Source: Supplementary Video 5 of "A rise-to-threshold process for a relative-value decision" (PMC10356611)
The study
The authors record from oviDNs, descending neurons with cell bodies in the brain and outputs in the abdominal ganglion, which earlier work showed are needed for egg laying. Gravid, head-fixed females walk on a rotatable wheel carrying agarose.

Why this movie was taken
It is an example of optogenetic stimulation during imaging. oviDNs express the calcium sensor GCaMP7f and the red-light-gated channel CsChrimson. The experimenter triggered 5 s, high-intensity 660 nm pulses by hand. Left: side view of fly and wheel, with a painted dot used to track rotation. Middle: close-up of the fly; coloured dots are tracked body points (the paper names neck, ovipositor and proboscis tip among them; colours are not explained). An orange dot here marks stimulation. Right: two-photon oviDN image, apparently a cell body in false colour. Below: fly position on the wheel (orange marks stimulation; other coloured marks appear to be annotated behaviours) and oviDN ∆F/F, both against time in seconds. ∆F/F and brain images are smoothed over 2 s. Playback 5×; no scale bar.

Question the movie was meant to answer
What happens to oviDN calcium and to the fly's behaviour when oviDNs are stimulated with light?

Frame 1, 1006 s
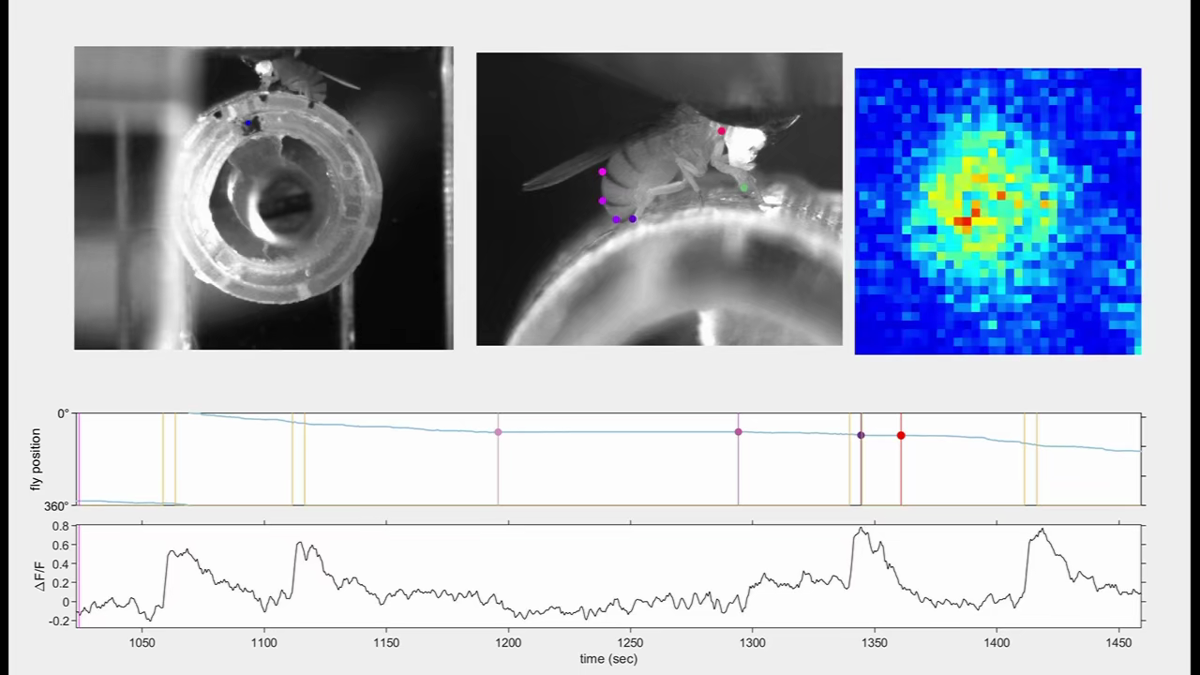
The oviDNs here sit at baseline in a gravid female that is not being stimulated. She stands on the agarose wheel with a full, rounded abdomen, its tip curved down close to the surface; one still frame cannot show whether that is a resting posture or the start of a bend. At the cursor, near 1024 s on the plot's clock, ∆F/F is about −0.1, and no stimulation dot is showing. The cell body still looks bright because its image shows GCaMP7f fluorescence, including resting signal, so ∆F/F is the better guide to activity.

From earlier work, oviDNs carry commands from the brain to the abdominal ganglion, whose motor circuits bend the abdomen and work the ovipositor. In normal laying, an egg is ovulated into the uterus, the fly explores, then bends and deposits it.

Red light should open CsChrimson, letting in cations that depolarise the neuron; calcium entering through voltage-gated channels would then brighten GCaMP7f. The pre-drawn trace already shows four pulses, each followed by a steep rise to roughly 0.5–0.8 and a decay over tens of seconds. What remains to be seen is whether imposed activity makes her bend, and whether depositing an egg also requires one ready in the uterus.

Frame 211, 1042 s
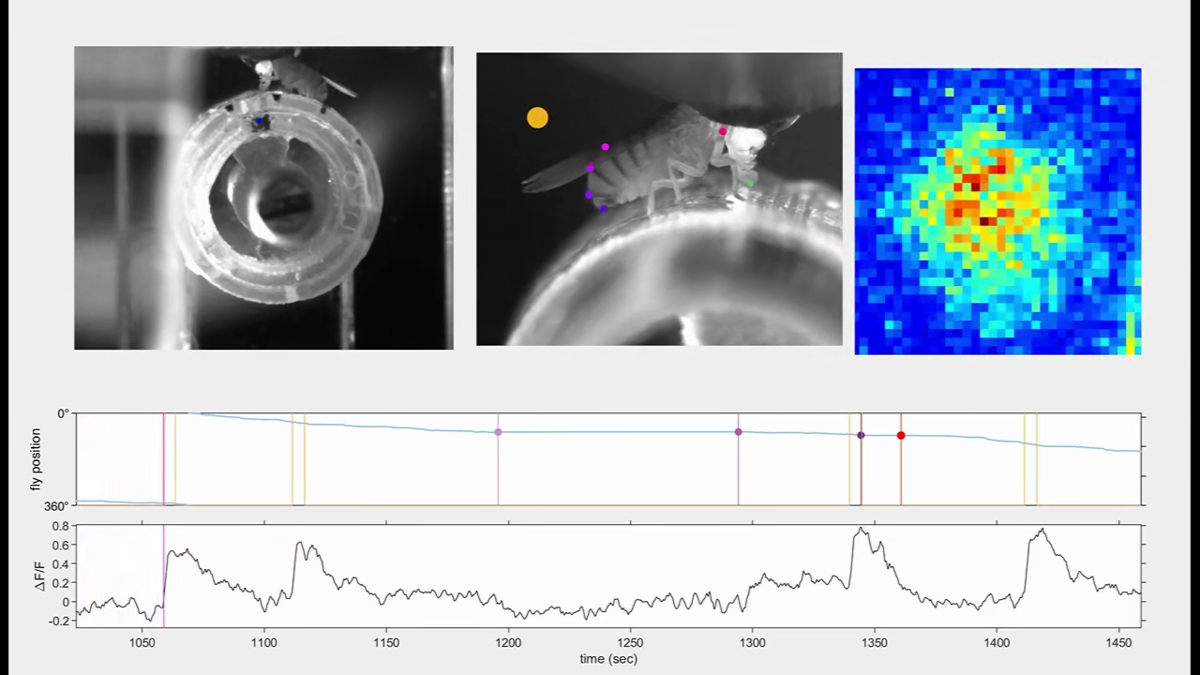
The first red-light pulse has just begun, and the oviDNs are starting to leave baseline. With the stimulation dot on, near 1059 s on the plot's clock, the GCaMP7f signal in the cell body brightens and ∆F/F starts its steep climb from about −0.05, after a dip near −0.2 at 1053 s. This fits CsChrimson depolarising the cell and letting calcium in, although the 2 s smoothing blurs the exact onset.

Her abdomen was already moving before the light. It stayed curled toward the agarose, lifted and straightened for about 5 s from 1043 s, curled fully back down by 1049 s, and lifted again a second or two before the light, while she shifted the wheel slightly. The curl was therefore a posture she could leave and resume: the first lift came with ∆F/F near zero, and she held the next curl through the dip. Other motor circuits probably drive these adjustments, perhaps during stepping or shifting of the abdomen.

At pulse onset she is not bent, so any bend still has to develop. No egg is visible.

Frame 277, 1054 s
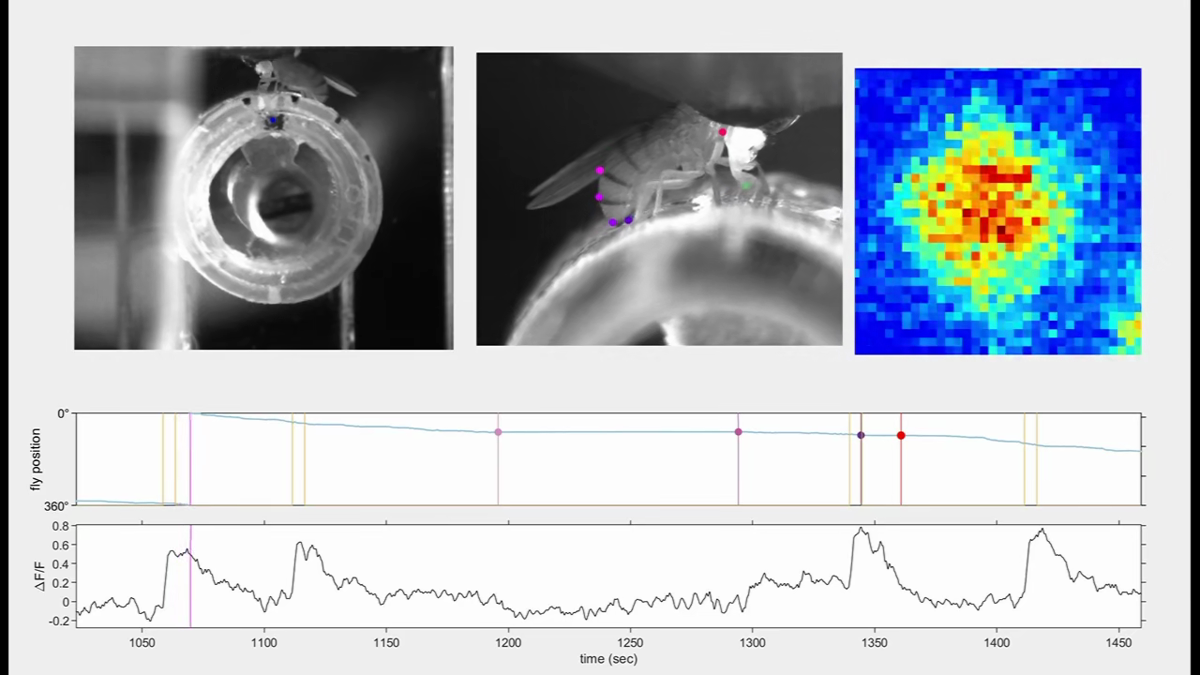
Driving the oviDNs is followed by abdominal bending. Within about 2 s of light onset, as GCaMP7f brightens in the cell body and ∆F/F climbs to about 0.5, the raised abdomen lowers and its tip curls under to the agarose, tightest near the end of the pulse. That order fits oviDN output recruiting abdominal motor circuits. Still, she held a similar curl before any light, so one bend cannot exclude a spontaneous return to that posture or a reaction to the light.

The bend outlasts the pulse: about 6 s after the light goes off, near 1070 s on the plot's clock, the tip is still curled and ∆F/F remains near 0.5. CsChrimson closes far faster than this, and smoothing adds only a couple of seconds, so the neuron probably keeps firing or its cell body clears calcium slowly.

In the last few seconds her wings briefly spread, her legs step and the wheel turns, so the bend does not stop her moving. The turning wheel brings a pale, egg-shaped object into view ahead of her; lying in front, it is probably an egg from earlier. Nothing emerges at the ovipositor, and whether an egg was ready in the uterus cannot be seen.

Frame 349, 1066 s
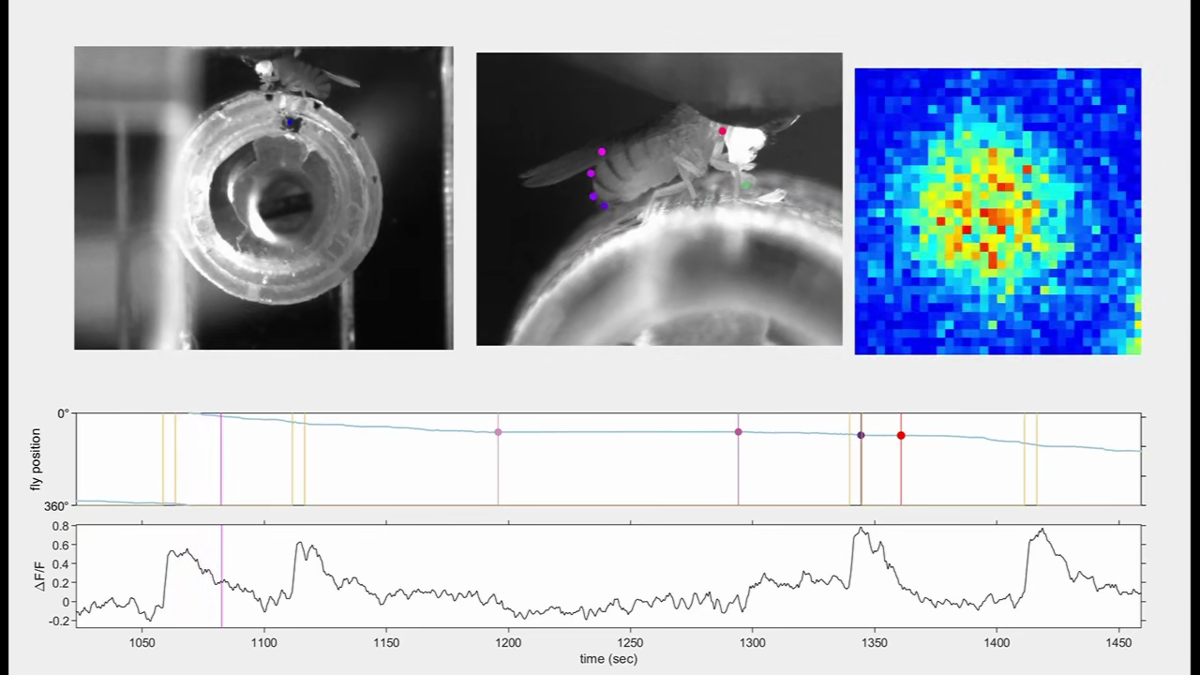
The oviDNs are returning toward baseline, and the abdominal bend is released on the way down. Over about 12 s with no light, ∆F/F falls from about 0.5 to 0.2 and GCaMP7f dims in the cell body. The abdomen stays curled for the first few seconds, lifts abruptly at about 1076 s on the plot's clock, partly lowers, touches down again for about a second near 1080 s, and is lifted once more by 1082 s.

The first release thus comes while oviDN calcium is still raised, at roughly 0.3. Abdominal motor circuits may need oviDN drive above some level to hold the bend, but this is one trial, she re-curled at lower calcium, and she also straightened before any light. The slow decay could reflect fading firing or slow calcium clearance in the cell body, so it need not track output at the axon terminals.

She also steps forward, turning the wheel by about 12°, and the earlier egg-shaped object approaches her head; a slender filament at its upper end fits an egg. None emerges from her own ovipositor, so this bend ended without evident deposition; perhaps no egg was ready in the uterus, or the drive was too brief.

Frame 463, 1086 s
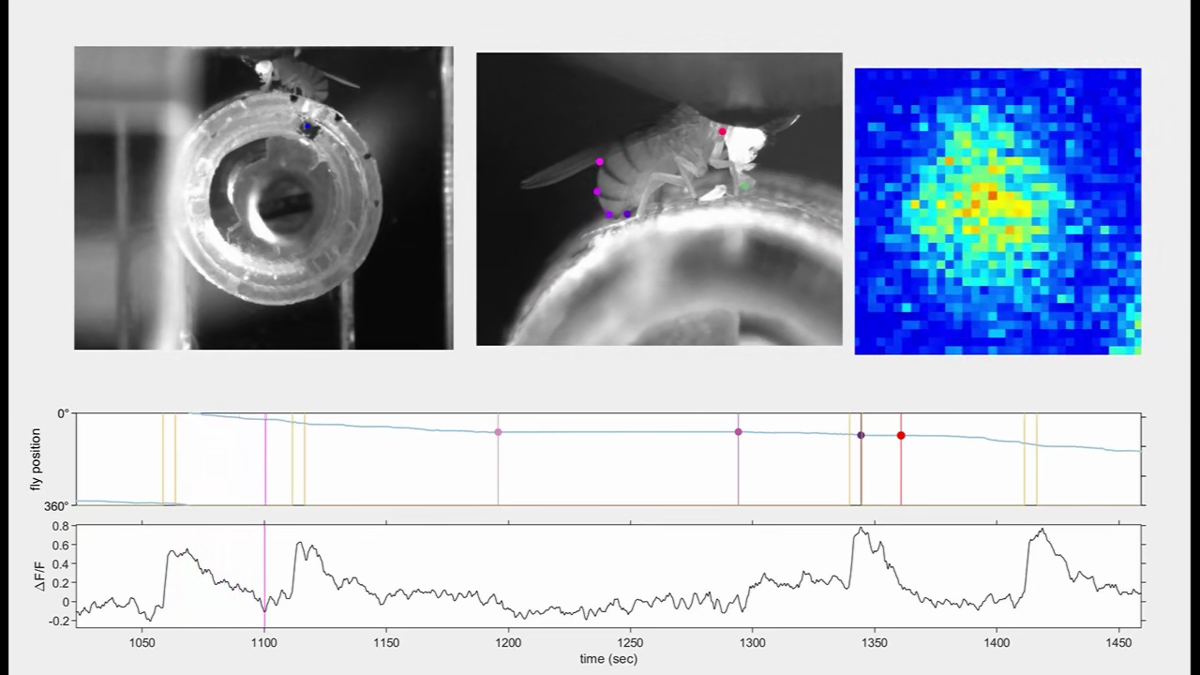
The oviDNs finish returning to baseline, yet the abdomen keeps moving, so its posture is no longer following their calcium. GCaMP7f dims steadily in the cell body as ∆F/F drops from about 0.2 to −0.1 by 1100 s on the plot's clock, some 35 s after the pulse. Meanwhile the abdomen curls back to the agarose within a few seconds, partly straightens once more, then curls again and stays down for the last several seconds, with no stimulation dot.

This weakens my earlier suggestion that falling oviDN drive released the bend: she now holds a similar curl at baseline. Abdominal circuits can evidently produce this posture without raised somatic calcium, probably through other inputs such as those adjusting the body during stepping, since her legs reposition and the wheel turns slightly. Local ovipositor or uterine feedback is another possibility. A curl alone is therefore a poor sign of oviDN activation.

The earlier egg passes under her head as she steps. No new egg emerges at the ovipositor.

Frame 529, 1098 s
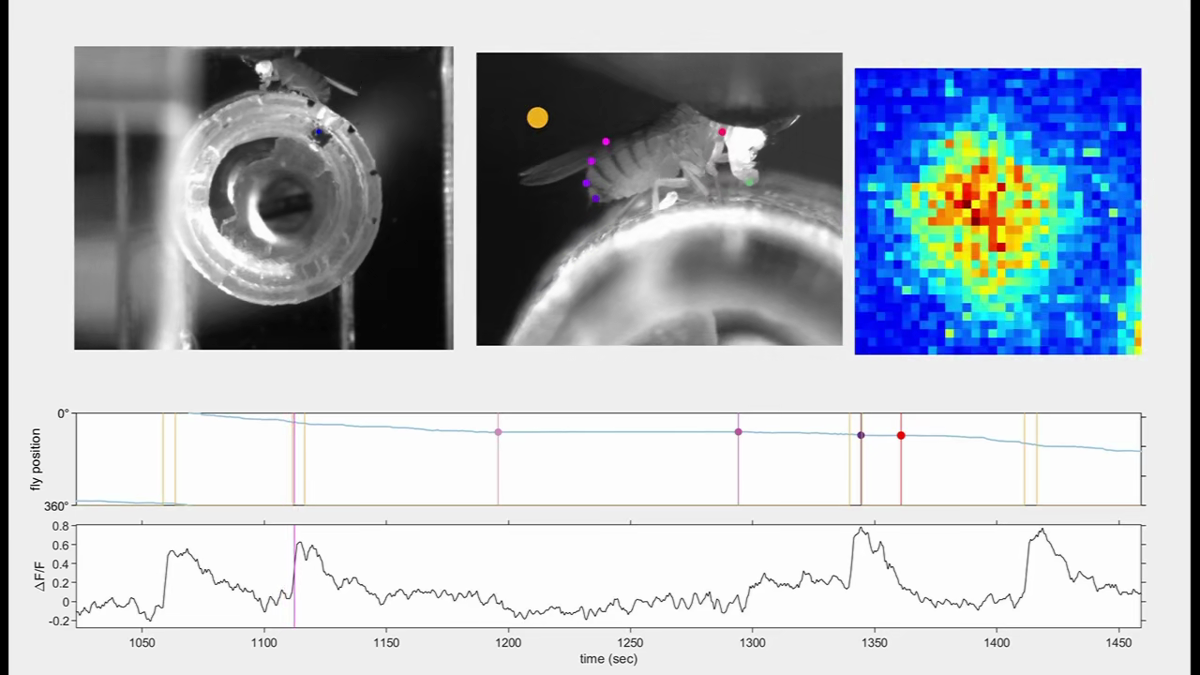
The second light pulse has just begun, and the oviDNs are again leaving baseline. For about 10 s beforehand ∆F/F only wavers around zero; now, near 1112 s on the plot's clock with the stimulation dot on, GCaMP7f brightens sharply in the cell body and the trace enters its steep climb. The repeat of the first response so soon after light onset supports CsChrimson as the cause.

The abdomen held its curl throughout most of that quiet stretch, so a sustained bend needs no raised somatic calcium. At about 1110 to 1111 s, a second or more before the stimulation dot appears, it straightened and lifted off the agarose as her legs repositioned and the wheel turned. The lift is therefore not a startle to the light. Like the lift before the first pulse, it more likely belongs to stepping; the experimenter, triggering by hand, may have waited for an unbent abdomen.

She therefore starts this pulse straightened, giving a second test of whether oviDN drive brings the tip down. The earlier egg now lies beside her hind leg, and no new one is emerging.

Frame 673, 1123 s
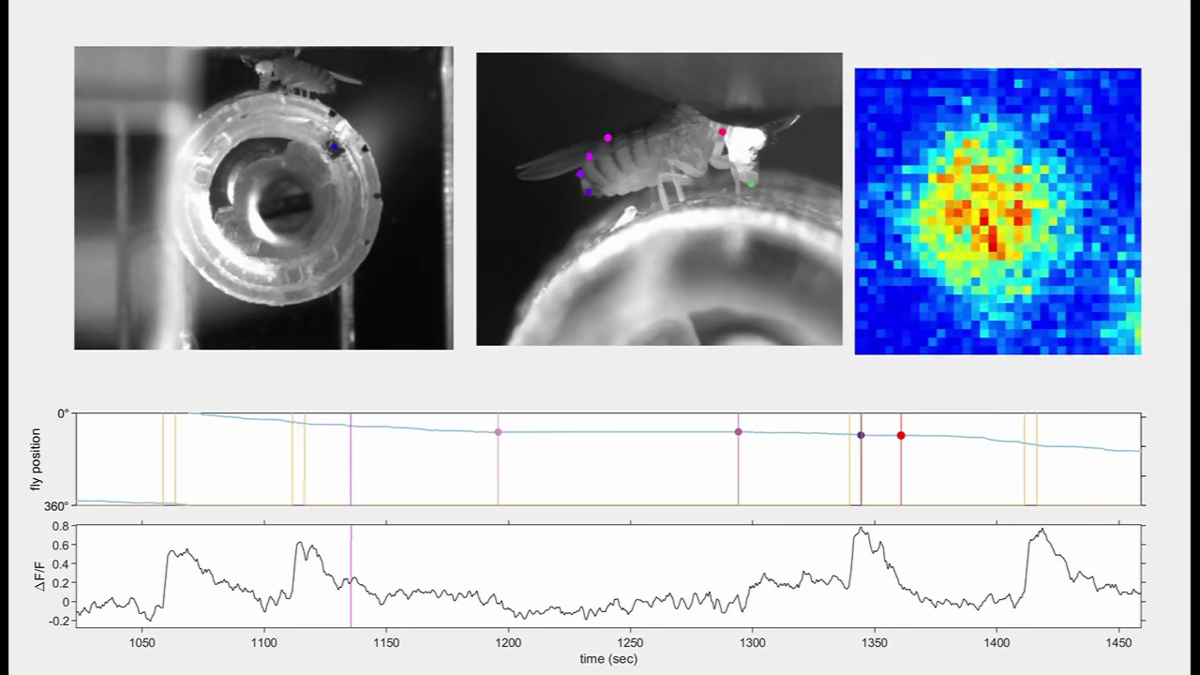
Driving the oviDNs is again followed by a bend. While the light is on, the straightened abdomen lowers and curls within about 2 s; shortly after it goes off, the ovipositor is at the agarose with ∆F/F near its peak of roughly 0.6. Two pulses, each starting from an unbent abdomen, strengthen the case for recruitment of abdominal circuits, though spontaneous curls and a reaction to light remain alternatives.

The curl then loosens gradually from about 1120 s on the plot's clock as ∆F/F falls to about 0.15 by 1131 s, the tip staying low. Near 1135 s she straightens, lifts the tip and steps, while ∆F/F edges back up to about 0.25. The slow loosening could follow fading oviDN drive, but the final lift comes without a calcium drop, so locomotor circuits probably help end the bend.

As she steps, the wheel carries the earlier egg back from her hind leg to just in front of the ovipositor. It was there before this bend, and no second one appears, so the bend produced no evident deposition. In other work, most oviDN activations also evoked ovipositor contact or burrowing without an egg (PMC10713638).

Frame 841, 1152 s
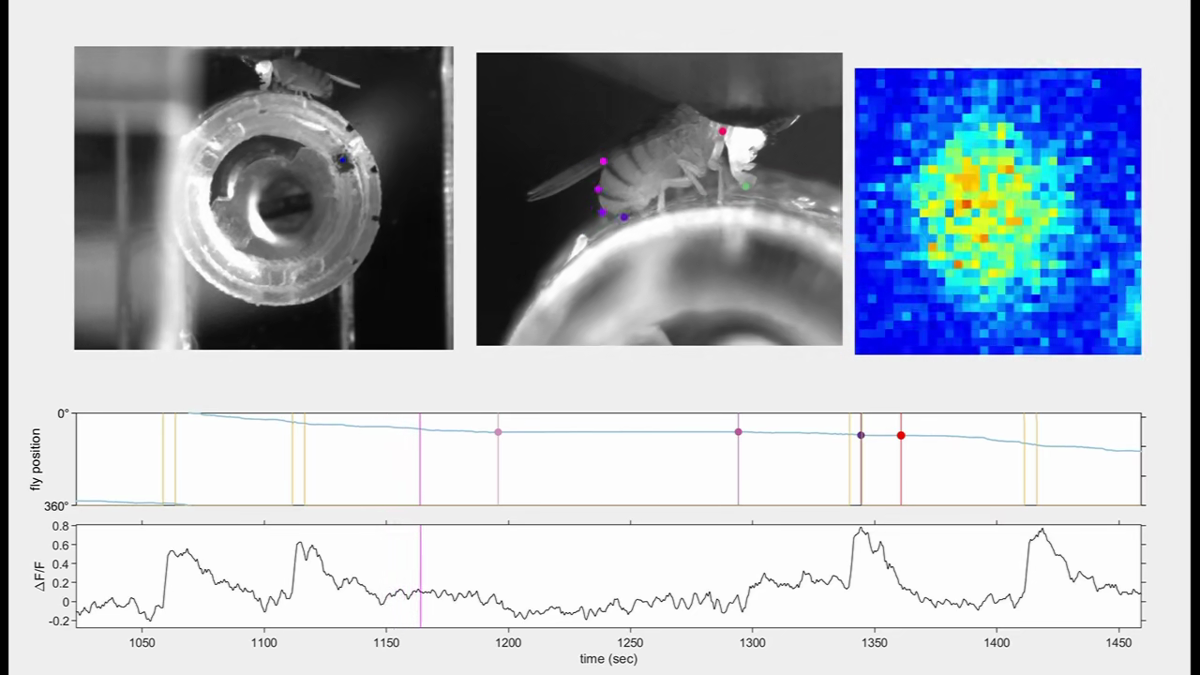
The abdomen bends again with no light. From a straight, lifted abdomen the tip comes down near the agarose from about 1142 s on the plot's clock and is fully tucked under the body by 1152 s, staying there for about 10 s before a brief lift at 1163 s. Meanwhile ∆F/F falls from about 0.25 to zero by 1148 s, then recovers only to about 0.1 and hovers there, with modest change of GCaMP7f in the cell body.

The bend therefore starts as somatic calcium falls and tightens at a level far below the pulse peaks, so a late effect of the second pulse is unlikely; abdominal circuits are more likely driven by other inputs, or by oviDN output too weak to show here. In freely moving females, bending the abdomen to touch the substrate is part of exploration (PMC10713638), which may apply here. The bends that follow light therefore stand out by their timing, not their posture.

She keeps stepping while curled, and the wheel carries the earlier egg farther behind her. That weakens my suggestion that locomotor circuits end a bend: walking and bending can coexist. No second egg appears, so even this sustained contact produced no evident deposition.

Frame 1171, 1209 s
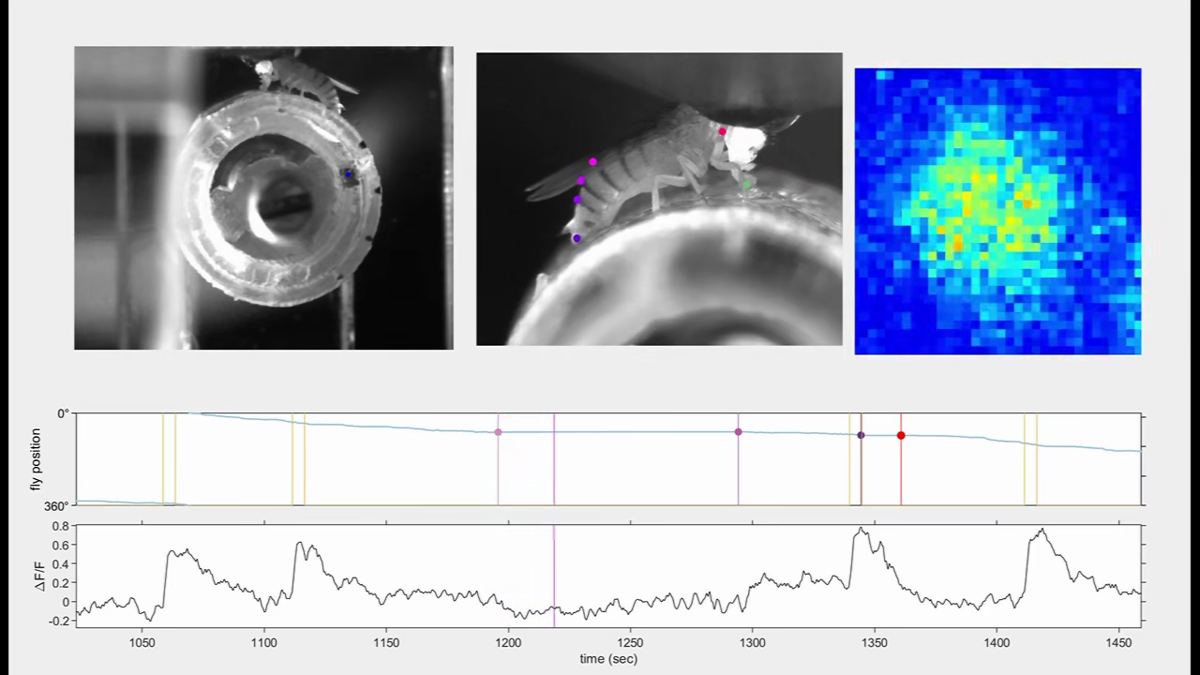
The female may now be ovulating, with her oviDNs falling quiet as she does. Until about 1192 s on the plot's clock she walks on intermittently, alternately lifting and curling the abdomen: lifted for much of 1165 to 1171 s, curled for about 10 s, then lifted several times between 1183 and 1191 s. She then stops turning the wheel, and over the next 27 s her abdomen uncurls and steadily lengthens, the distance from neck to ovipositor growing by roughly a third, ending stretched back and down with pale tissue exposed at its tip. This is slower and more sustained than the earlier lifts, and an annotation falls at its start, near 1196 s. In other work, abdominal contortions with the ovipositor extruded mark ovulation (PMC10713638); the egg itself cannot be seen here.

GCaMP7f dims in the cell body as ∆F/F, after holding near 0.1 for tens of seconds, drops to about −0.1 and stays there. Because a plateau came first, this is probably reduced oviDN activity, perhaps inhibition around ovulation, rather than the tail of the second pulse, though slow baseline drift is possible.

If she is ovulating, her uterus was probably empty during the first two pulses, which would explain bends without eggs.

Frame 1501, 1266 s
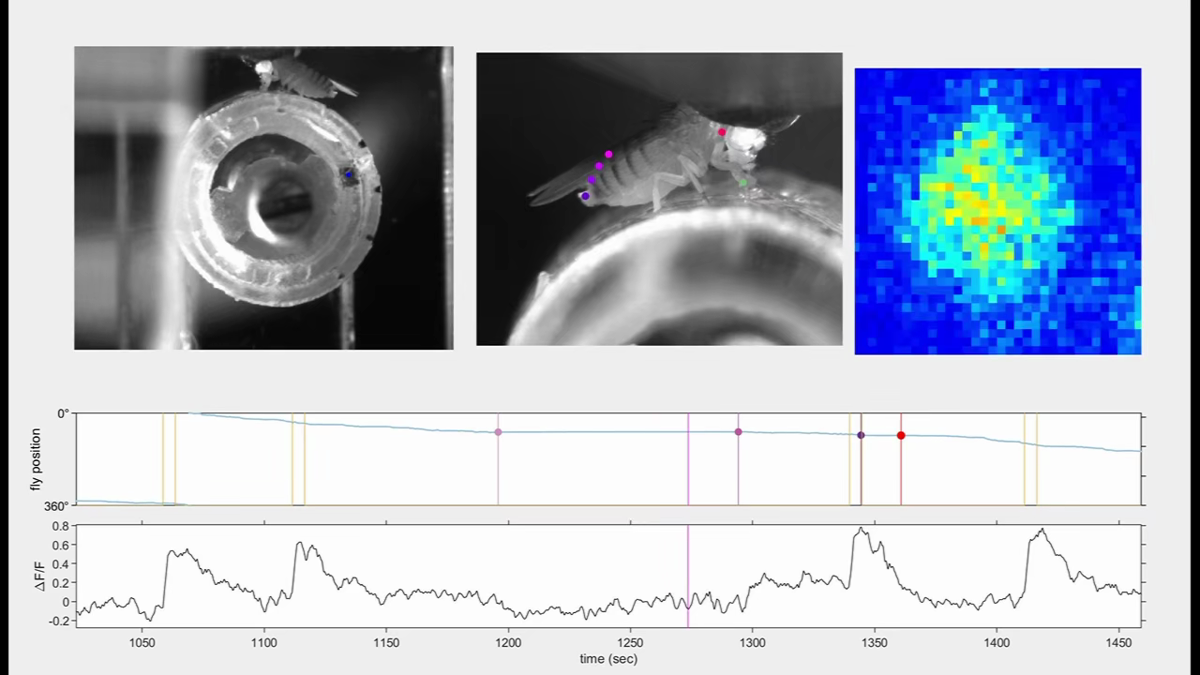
The female's abdomen is slowly recovering from its long stretch, and the oviDNs climb back toward baseline with no light. By about 1228 s on the plot's clock the abdomen has swung out straight behind her, still long. Over the next 25 to 30 s it shortens and lifts clear of the agarose, the pale tissue at the tip becomes less exposed, and it then holds still. The wheel does not turn, so this is abdominal motor activity without walking.

∆F/F sits near −0.1 until about 1235 s, then returns to wavering around zero by 1250 s as the contortion subsides; the cell body's GCaMP7f changes only modestly. A dip spanning the contortion and reversing afterwards fits transient inhibition better than steady drift, though the change is small and this is one event.

The sequence strengthens the ovulation reading: she may now hold an egg in the uterus, but none can be seen. If so, the next pulse, pre-drawn near 1340 s, would test oviDN drive with an egg ready.

